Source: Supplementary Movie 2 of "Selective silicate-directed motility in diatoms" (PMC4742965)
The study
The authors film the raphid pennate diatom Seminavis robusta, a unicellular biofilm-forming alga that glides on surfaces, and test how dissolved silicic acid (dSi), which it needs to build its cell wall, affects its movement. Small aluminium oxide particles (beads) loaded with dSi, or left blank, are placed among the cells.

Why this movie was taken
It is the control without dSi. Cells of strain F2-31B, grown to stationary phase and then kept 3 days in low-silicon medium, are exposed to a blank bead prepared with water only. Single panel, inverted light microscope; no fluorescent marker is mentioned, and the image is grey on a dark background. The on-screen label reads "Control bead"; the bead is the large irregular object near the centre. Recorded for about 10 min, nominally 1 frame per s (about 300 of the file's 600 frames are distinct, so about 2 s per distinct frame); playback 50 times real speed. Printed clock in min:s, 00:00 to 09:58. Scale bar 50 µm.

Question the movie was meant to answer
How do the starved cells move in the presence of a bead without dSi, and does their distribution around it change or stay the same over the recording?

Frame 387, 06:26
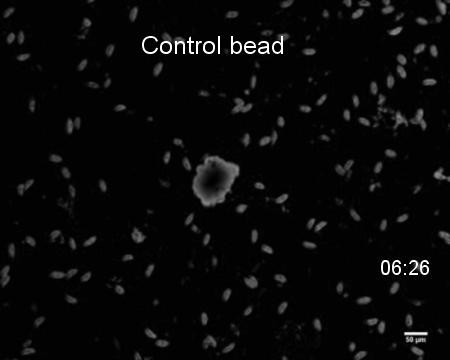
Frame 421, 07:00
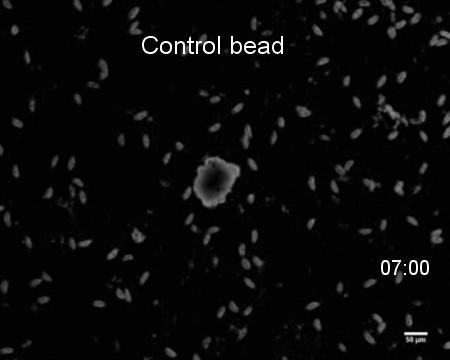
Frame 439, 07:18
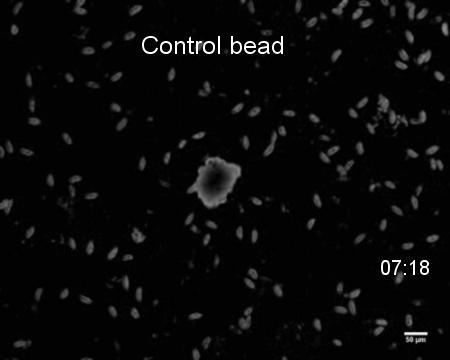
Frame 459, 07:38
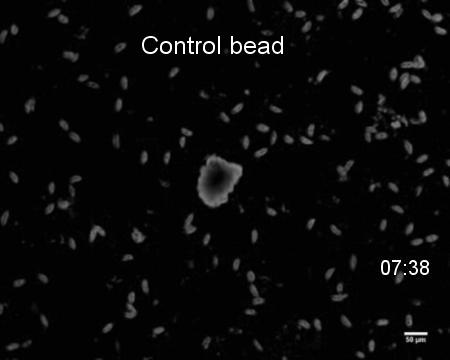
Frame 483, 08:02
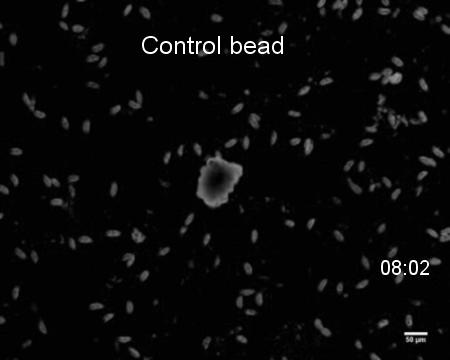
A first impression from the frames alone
A bead about 105 µm across is displaced in steps and its outline changes. Seen: the bead stays put until about 06:10, then shifts by roughly 16 µm in total while nearby debris stays fixed, so stage drift is unlikely. One 3-5 µm step coincides with a cell sliding under the left flank at about 07:20; another at about 08:35-08:42 has no cell visible at the rim. The outline in late frames also differs from the start, consistent with tilting or rolling. Cells about 25-30 µm long may lever or roll a much larger particle, possibly several acting unseen beneath (inference). In a dSi-bead assay, such movement would shift the source of the gradient.

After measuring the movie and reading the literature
A large bead shifts among gliding diatoms
In three of three silica-assay movies where it could be measured, a mineral grain much larger than the surrounding gliding algae shifted or tilted by 6 to 30 micrometres while fixed debris stayed put, probably because the algae disturb it, but no movie without cells exists to prove that.

What is not shown comes first. No movie has a bead without moving cells, the bead is opaque, and within this movie the link between cells and bead motion is weak. Of 35 detected rim contacts, those that could be tested are not followed by extra motion when timed from their start (p 0.105; 0.62 in the busy period); timed from their end there is a weak excess (p 0.021; 0.10), uncorrected. Five of five early contacts moved nothing. Rim occupancy does not predict speed.

The observation itself is sound. A blank alumina grain lies still for six minutes, to within 0.2-0.3 µm. From 06:16 it moves in three episodes and ends about 16 µm from its start. Debris on the dish drifts about 2 µm, slowly and in another direction, and was subtracted. The outline fits its starting shape less and less while its area stays constant, so the grain probably tilts as it travels. Cells go under or come out of the rim near three of three episodes, including the one reported to have no cell; but cells are so frequent then that chance overlap is likely.

The other movies carry the case. Displacement is seen in two of four, and the other two cannot be measured. In the silicate-loaded bead movie, cells gather, the bead creeps left, then at about 09:21 it is shifted some 30 µm in six seconds and changes outline. That jump survives when only the dark core of the bead is followed, and seven of seven fixed patches stay within half a pixel. Its motion rises with crowding (rho 0.64), though both also rise with time and touching cells inflate the path. In the one-hour control the bead tilts about 6 µm at 10-13 min and then holds its place even though cells still touch it.

I therefore judge it likely, about three in four, that gliding cells disturb the beads. Whether they wedge beneath, push from the side, or only release an unstable grain is untested; toppling is the main rival.

The paper uses the bead as a fixed centre and, in the passages, Figures 2-4 and supplementary text and figure inspected, does not mention its movement. Shifts of 16-30 µm are small beside its 112 µm bins, so its conclusions are not threatened. The nearest opened work shows gliding diatoms pushing neighbours and micropipettes with up to 0.8 nN. What remains new is the size of the body moved, and a possible feedback in which attracted cells shift their own nutrient source, which rests on one bead.

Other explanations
1) Passive settling or toppling of an unstable grain, spontaneous or released by a touch: about 0.18 as main cause. For: irregular grain, outline change, sudden onset, and no significant link of contact starts to motion. Against: three episodes over 160 s after 6 min of rest; reversal of direction in Movie 3 (left about 9 px, then right and down). 2) Fluid flow, convection or a knock to the dish: about 0.05. Debris is stuck down, so flow is not strictly tested; no common shift of debris is seen at the Movie 3 jump. 3) Stage drift or registration error: under 0.01. 4) Focus or background-subtraction changes: under 0.02 for translation, perhaps 0.1 for the outline part; the dark centre looks like a processing effect, but area is constant. 5) Cells stuck to the rim fooling segmentation: explains brief jumps (frames 345, 590), not the lasting displacement, and not the Movie 3 core shift.

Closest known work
Nearest opened: PMC10547550 (opened, keyword passages): gliding Nitzschia diatoms push, deflect and rotate other cells, tunnel in gels and exert about 700-800 pN on micropipettes. Same: gliding diatoms displace external objects. Left as new: a mineral grain about 100 µm across that shifts and tilts among gliding Seminavis, with cell causation still unproved. PMC11962607 (opened, keyword passages): Seminavis robusta and others glide over and between cryolite particles, treated as obstacles; no displaced grain in the passages. PMC6331598 (opened, keyword passages): same bead assay in Seminavis, radius set from the bead edge; no bead movement in the passages. PMC13014229 and PMC4992151 (abstracts only): swimming Chlamydomonas move passive particles by bioconvection or entrainment; different mechanism. PMC6460271 (listed only; not opened). Older reports of particles carried along the raphe are recalled and unchecked.

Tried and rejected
Against the reading: bead speed vs rim occupancy, main movie, rho -0.28, p 0.85; Movie 4 only rho 0.21, p 0.071; contact starts vs bead displacement p 0.105 and 0.62; contact ends p 0.021 and 0.10, uncorrected; 5 of 5 early contacts followed by no motion; in Movie 4 cells keep touching the bead after about 13 min (rim occupancy includes an attached cell) yet it returns to the same position within about 0.1 px at most sampled times. Methods: mask centroid is contaminated by touching cells, replaced by rigid registration and, for the Movie 3 jump, by the dark core. First registration script failed. Movie 5 segmentation broke and Movie 6 was not segmented. Global debris registration of Movies 3 and 4 gave zero shift at modest correlation 0.46-0.78; debris patches confirm it for the Movie 3 jump (the three brightest spots picked there are the clock label and were not counted). Searches on sediment grains, raphe transport and gliding cyanobacteria showed no report of a diatom-moved grain of this size.

